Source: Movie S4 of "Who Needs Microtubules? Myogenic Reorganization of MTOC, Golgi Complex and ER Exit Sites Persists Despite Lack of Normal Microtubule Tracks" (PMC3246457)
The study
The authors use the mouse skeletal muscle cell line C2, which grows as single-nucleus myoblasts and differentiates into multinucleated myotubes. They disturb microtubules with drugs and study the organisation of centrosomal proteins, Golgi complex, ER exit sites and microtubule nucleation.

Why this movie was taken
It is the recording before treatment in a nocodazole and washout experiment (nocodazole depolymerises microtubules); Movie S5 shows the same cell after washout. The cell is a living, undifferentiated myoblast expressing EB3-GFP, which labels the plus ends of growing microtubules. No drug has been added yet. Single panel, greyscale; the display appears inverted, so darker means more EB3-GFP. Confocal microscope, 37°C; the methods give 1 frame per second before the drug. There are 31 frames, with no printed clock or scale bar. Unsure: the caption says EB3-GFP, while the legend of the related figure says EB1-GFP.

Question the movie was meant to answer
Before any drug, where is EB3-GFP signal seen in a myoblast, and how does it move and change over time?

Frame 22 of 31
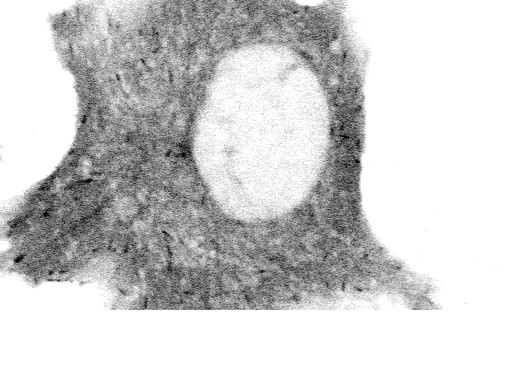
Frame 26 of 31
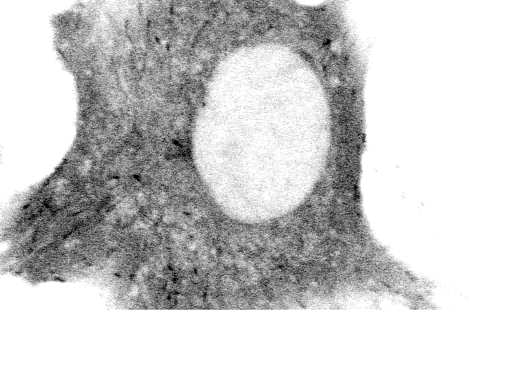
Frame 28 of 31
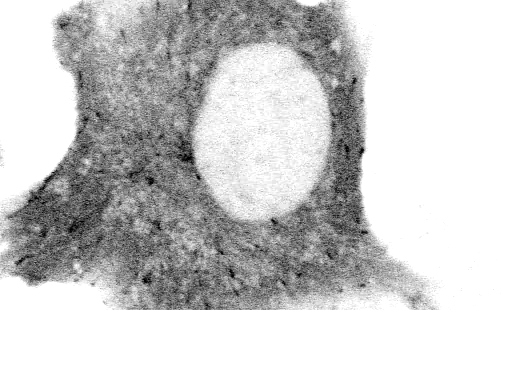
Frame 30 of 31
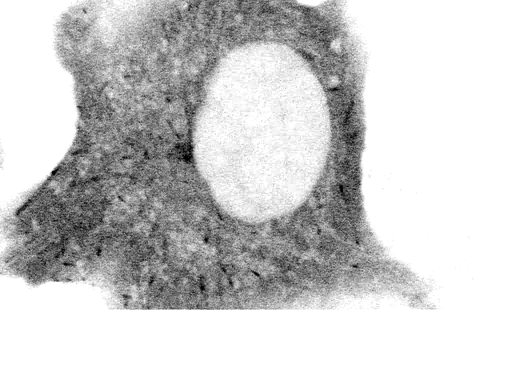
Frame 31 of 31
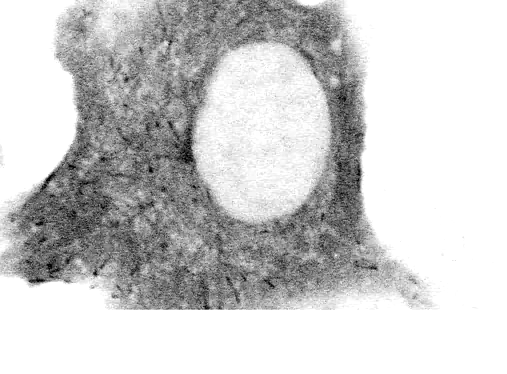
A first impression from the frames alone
EB3-GFP forms unusually long lines on the curved cortex, as if plus ends bend and keep growing along it. Seen: in frames 28-30 EB3-GFP lies along the cell edge as a continuous line, clearly longer than most interior comets, with its dark part shifting toward the process tip. In frame 31 that line is gone and a second spot behind it has advanced and lengthened. Known: plus ends reaching the cortex often pause or shrink, and the notes cite that only a minority grow on in control C2C12 myoblasts. Inference: the concave edge, which often carries actin cables, may deflect tips and guide growth. The length could mean slow EB3 loss on a bent lattice or several tips in a row. Time steps here are probably about 4 s, so single-tip identity is not secure.

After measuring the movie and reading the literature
Growing microtubule tips run along concave cell edge
Before any drug, four EB3 tracks in one muscle precursor cell run along its inward-curving edge, but they are not clearly commoner or longer than tracks just inside it, and the late 'long lines' come where the movie appears to switch to a longer time step.

What fails comes first. The claim of unusual length needs edge comets longer than comparable comets nearby. They are not clearly so: runs of 16 px or more are 6/31 at the edge and 8/30 just inside in frames 1-25, and 3/11 vs 6/45 in frames 26-31 (p=0.36). The claim of bending after contact needs a visible arrival and turn; 1 comet, in frames 10-12, looks like that. Lattice and actin tests cannot be run on this movie.

What is seen: EB3 lines do lie on the concave margin in the last frames. Three moving runs of 18-22 px, about 2 um by my scale, survive removal of the static rim in frames 29-31; the lower line of frame 28 does not.

The behaviour is not confined to those frames. In frames 1-25 four edge tracks in this one cell exceed a shuffled control repeated with 60 shuffles: three toward the upper corner, one toward the process, at 3-4 px per frame. Inner strips gave 2, 2 and 1. At the stated 1 frame per second this is 0.3-0.4 um/s, ordinary growth. So tips grow along the edge, as they do inside; no preference for the edge is shown.

The last frames differ in time. At frame 26 the correlation between neighbours drops and brightness steps. Their comet motion is best matched by taking every 4th early frame, in 2 of 2 regions, and 4 was the longest spacing I could test. I infer an interval at least 3-4 times longer, so edge comets seem to jump and vanish. Noise gives no sign of averaging or trailing. The paper's Methods do not mention this change.

Evidence for something more: in 2-D segmentation the edge has a longer upper tail, with three late objects longer than any interior one, and in frames 1-25 the edge exceeds the deep cytoplasm (6/31 vs 4/118, p=0.006, uncorrected for repeated sampling). Overlapping tracks and the edge rim can produce both.

In S1, 3 tracks run along a concave margin but 9 in the strip inside; its filtering prevents length measurement. S5 and S6 show edge lines by eye only.

Figs 9 and 11 do not plot any of this. The nearest paper, PMC1971230, reports growth after cortical contact in about 20% of control C2C12 microtubules. What is left as new is one concave margin of one cell. Why tips run along it is untested. I rate this ordinary, of low interest.

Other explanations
1. Plus ends hit the cortex, bend and grow on. For: 1 oblique curved comet in frames 10-12 near (x 40, y 200) lines up with the margin. Against: 1 event, no lattice marker, no visible arrival for the other tracks. Not tested; about 35% as a minority route, compatible with the main explanation.
2. Slower EB3 loss on a bent lattice. For: longer upper tail at the edge. Against: medians unchanged, 8/30 just inside vs 6/31 at the edge, overlapping tracks in frames 16-20. About 7%.
3. Static edge thickening or membrane. A standing rim is visible after band-pass filtering and can lengthen 2-D segments, but moving runs survive static subtraction and 4 tracks exceed shuffled controls. About 3% as a full account.
4. Motion blur or temporal filtering: noise unchanged and uncorrelated; the same test gives 0.91 in filtered S1. About 2%.
5. Guidance by actin cables: no actin channel, cannot be run.

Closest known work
Nearest: PMC1971230 (opened by keyword). In C2C12 controls about 20% of microtubules continue growing after reaching the cortex, for 7.8 s on average; after EB3 knockdown 90% do, bending behind the tip. Same: myoblast line, growth after contact. Differs: GFP-tubulin, differentiating cells, no concave margin or comet length. Left as new: four edge-parallel EB3 tracks at one concave margin of one undifferentiated C2 cell.
PMC6035287 (opened): in vitro ends meeting barriers slide (bend and grow along), stall or buckle; EB3 increases stalling. Differs: artificial barriers.
PMC9866147 (opened): macrophage microtubules extend beneath the cortex and form bundles at the cell edge. Differs: cell type, mostly fixed.
PMC6698575 (opened): 3T3 EB3 tracks near the margin measured as a class; most grow toward the edge. Differs: track length, not comet length.
PMC8606533 (opened): EB-3 comet length follows preceding growth speed; no margin geometry in passages read.

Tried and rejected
2-D segmentation alone made the edge look special but can fuse comets with the rim; matched strips used instead. A greedy tracker stuck on static patches. The first shuffled control had 6 shuffles and a coarser speed grid, which favoured the edge; repeated with 60 on the same grid. Late-frame speed by line search failed. Drift 0-0.1 px. Slow lightening plus one step at frame 26. The first reader's ~4 s fits frames 26-31 only, if the first part is 1 frame/s.

